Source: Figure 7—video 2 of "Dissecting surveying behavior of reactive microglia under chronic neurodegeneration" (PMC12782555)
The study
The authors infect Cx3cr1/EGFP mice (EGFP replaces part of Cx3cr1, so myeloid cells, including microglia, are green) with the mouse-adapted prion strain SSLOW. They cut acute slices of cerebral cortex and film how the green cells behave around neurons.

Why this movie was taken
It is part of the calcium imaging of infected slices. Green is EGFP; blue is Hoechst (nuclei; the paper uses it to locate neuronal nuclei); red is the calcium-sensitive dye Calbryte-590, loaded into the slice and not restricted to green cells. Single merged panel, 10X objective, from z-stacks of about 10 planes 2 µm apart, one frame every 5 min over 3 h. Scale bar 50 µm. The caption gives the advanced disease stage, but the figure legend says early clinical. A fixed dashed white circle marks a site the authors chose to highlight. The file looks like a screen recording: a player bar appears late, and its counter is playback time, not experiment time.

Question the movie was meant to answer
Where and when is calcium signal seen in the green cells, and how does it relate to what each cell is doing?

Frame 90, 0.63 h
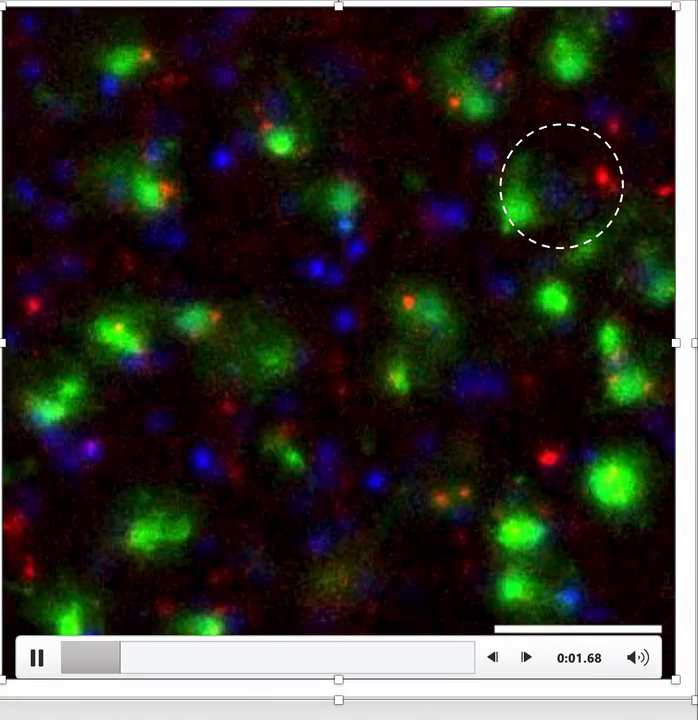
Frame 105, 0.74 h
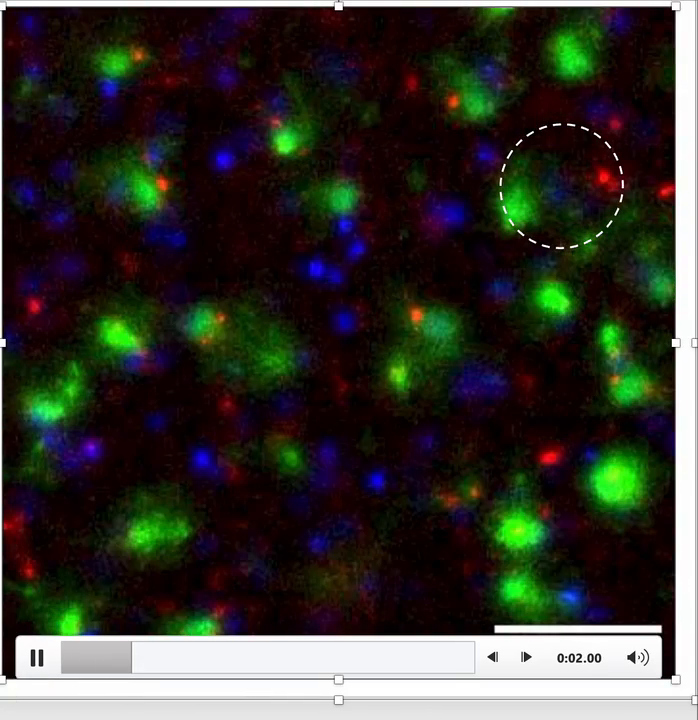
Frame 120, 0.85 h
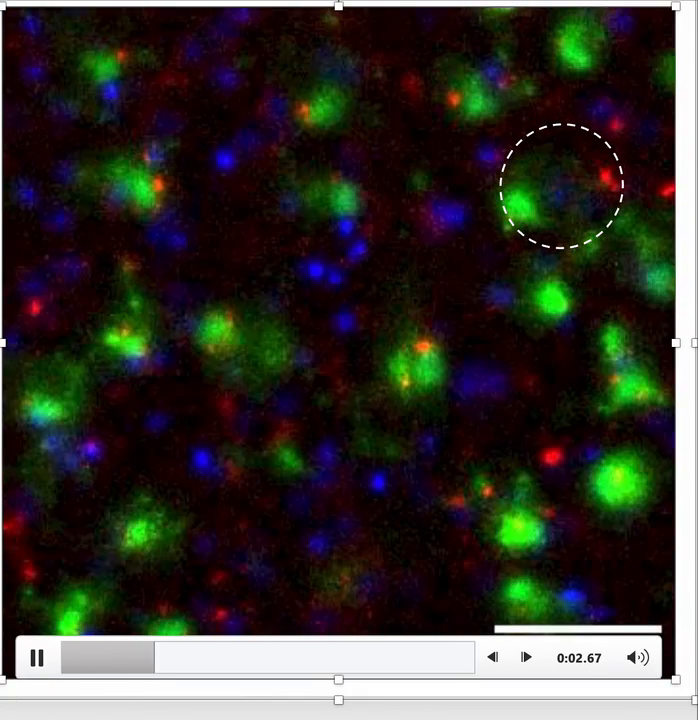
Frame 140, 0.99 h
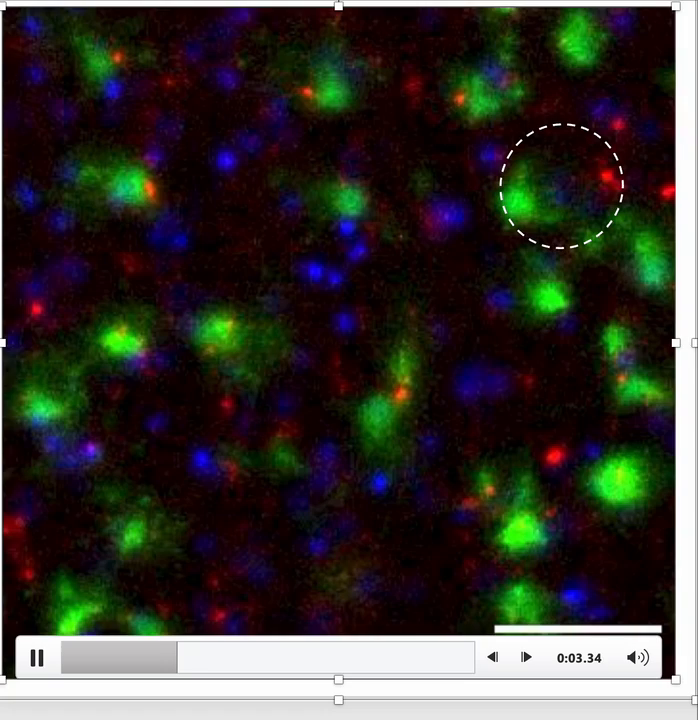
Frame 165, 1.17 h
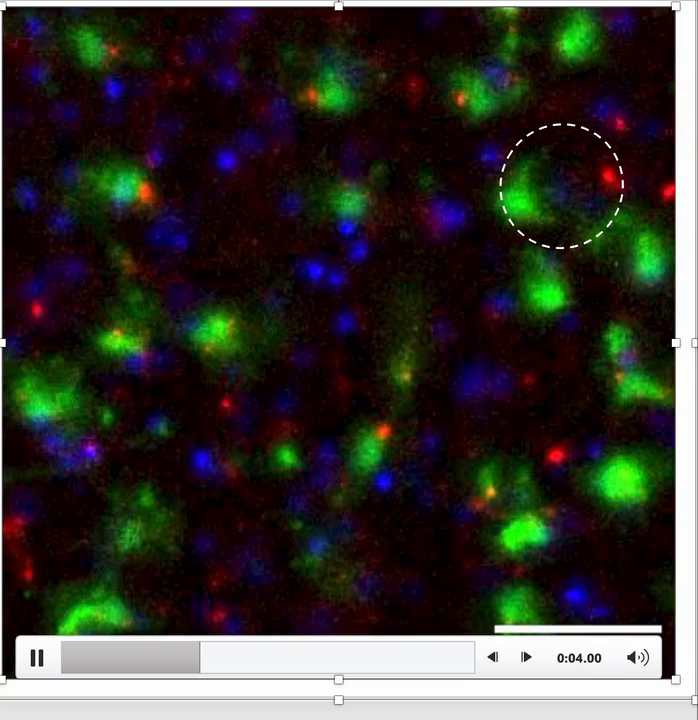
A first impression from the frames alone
Scattered Calbryte spots become one spot overlapping EGFP, as if particles were gathered. Seen: around 0.5-0.9 h separate Calbryte spots lie in a patch with little EGFP. From about 1.6 h EGFP fills the area, the spots form an arc by 1.84 h, they condense into one by 2.15 h, and by 2.6-3.0 h that spot overlaps EGFP strongly. The notes read the arc as this cell's own signal. Inference: a microglia may instead have reached pre-existing particles, collected them and merged them into one compartment. Dye-loaded organelles clustering inside one cell fit equally well.

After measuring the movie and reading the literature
Dye spots draw together inside one moving microglia
In one green brain immune cell, two calcium-dye spots that were with the cell from the first image travel with it and end up as one brighter spot, which looks like the cell rearranging its own contents and not like gathering loose particles, though true fusion is not shown.

The spots do become one, but the story starts differently from the first reader's account, and fusion itself is untested: the movie is a projected 10X stack with no organelle marker.

In one cell at the lower right of Figure 7-video 2, two Calbryte spots lie 4-9 um apart for two hours, are joined by an arc at 1.7-2.1 h, and form one spot from about 2.2 h to the end. The key correction is the first image: both spots are already in or at the edge of a compact green cell. The cell then spreads and dims, which makes the spots look loose. They are not. Each travels about 13-14 um. Of 23 long red tracks in this movie, none of the 11 EGFP-free ones moved more than 6.6 um, while 6 of 12 EGFP-associated ones moved 10-15 um, these two among them. Green did not arrive at waiting particles; the spots came with it.

The same movie holds a useful contrast. At the left edge a mobile cell carrying an arc of spots meets a stationary EGFP-free particle. The red signals look like one for several images, then the cell moves on and a particle is left behind. This 1 encounter speaks against ready pick-up, but it also shows that apparent merging can be mere overlap. In the lower-right cell no separation follows in the 10 images that remain.

Summed red gives a mixed answer. In spot apertures it is flat across the event (40.7k, 41.8k), then 47.6k; in a same-size disc with measured bleed-through it rises 12%, then 22%. The peak is clipped late and EGFP rises too. Rearrangement with some refocusing fits; a modest calcium rise is not excluded; strict conservation is not shown.

Beyond this movie, gathering of an arc was seen by eye in 1 of 4 other Calbryte movies, weakly supported by measurement, and no uninfected control exists.

The paper reports bright puncta as sustained calcium bursts and plots intensity per cell; Figure 7c shows this cell unmarked, and no passage read describes merging. The nearest known work is the gastrosome of microglia; stable lysosomal granules that distort calcium readings in mouse microglia are also known.

My reading, about 70% for this one cell, is rearrangement of material the cell already carried. The caution that such puncta may be compartments and not calcium bursts is an inference for this cell; it needs an unloaded slice, a lysosome marker and the unprojected stack.

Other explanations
1. Microglia gathers pre-existing loose particles (first reader): about 6% here. Against: spots are with the cell at image 0 and travel with it. In the 1 encounter found in this movie between a spot-carrying cell and a stationary EGFP-free particle, they overlapped, then the cell moved on and a particle stayed behind. For: B at the green edge; summed red rises somewhat.
2. Two EGFP cells, one spot each, that meet or hand over: about 9%. For: EGFP at A fades (29-57) while at B it is 84-152 during k9-19, and a bright neighbour is close. Against: both spots start in one compact cell.
3. A real sustained Ca2+ rise (authors' general reading) as main cause: about 8%. For: +12% to +22% summed red and a clipped peak. Against: EGFP rises together with it, and a rise does not by itself bring two spots together. Not testable at 5-min sampling.
4. Two spots only lining up in depth, or focus change: about 7% as main cause. For: the left-edge cell shows exactly this reversible overlap. Against: no separation in 10 further images.
EGFP bleed-through alone is excluded: median red rises from about 20 only to about 39 at EGFP 180-200 once playback runs.

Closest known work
Nearest: PMC13250125 (opened): states that phagosomes in zebrafish microglia fuse with one compartment, the gastrosome, and shows engulfed beads clustering over 24 h in human microglia-like cells. Same: several bodies drawn to one compartment in a microglia. Different: species, setting, known cargo. Left as new: 1 unmarked instance in a prion-diseased adult mouse slice with a calcium dye.
PMC13365027 (opened): same laboratory and assay; prolonged Calbryte bursts in aged and prion-infected mice; no merger in passages read.
PMC9674339 (opened): zebrafish microglia carry phagosomes to the cell body, where lysosomes fuse with them.
PMC8973892 (opened): autofluorescent granules in CD68+ lysosomes of mouse microglia do not respond to a calcium stimulus and distort calcium readings.
PMC10624656 and PMC10354229 (not opened, abstracts only): autofluorescent microglial lysosomes; perinuclear gathering of endolysosomes in phagocytes.

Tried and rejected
Repeated or spliced images: rejected. Tissue drift: rejected. EGFP bleed-through as the whole signal: rejected. Strict dye conservation, favoured in my first draft: withdrawn, since a same-size disc shows a rise. First automatic tracking was contaminated by the player bar and discarded; repeated with bar and circle masked. That run gave 3 merger candidates: this cell; the left-edge cell, where the overlap later separates; and one at (142,351) whose peak falls afterwards and which was not a clear merger. Tracking sums in Figure 7-video 1 are unreliable because other red spots enter the region.

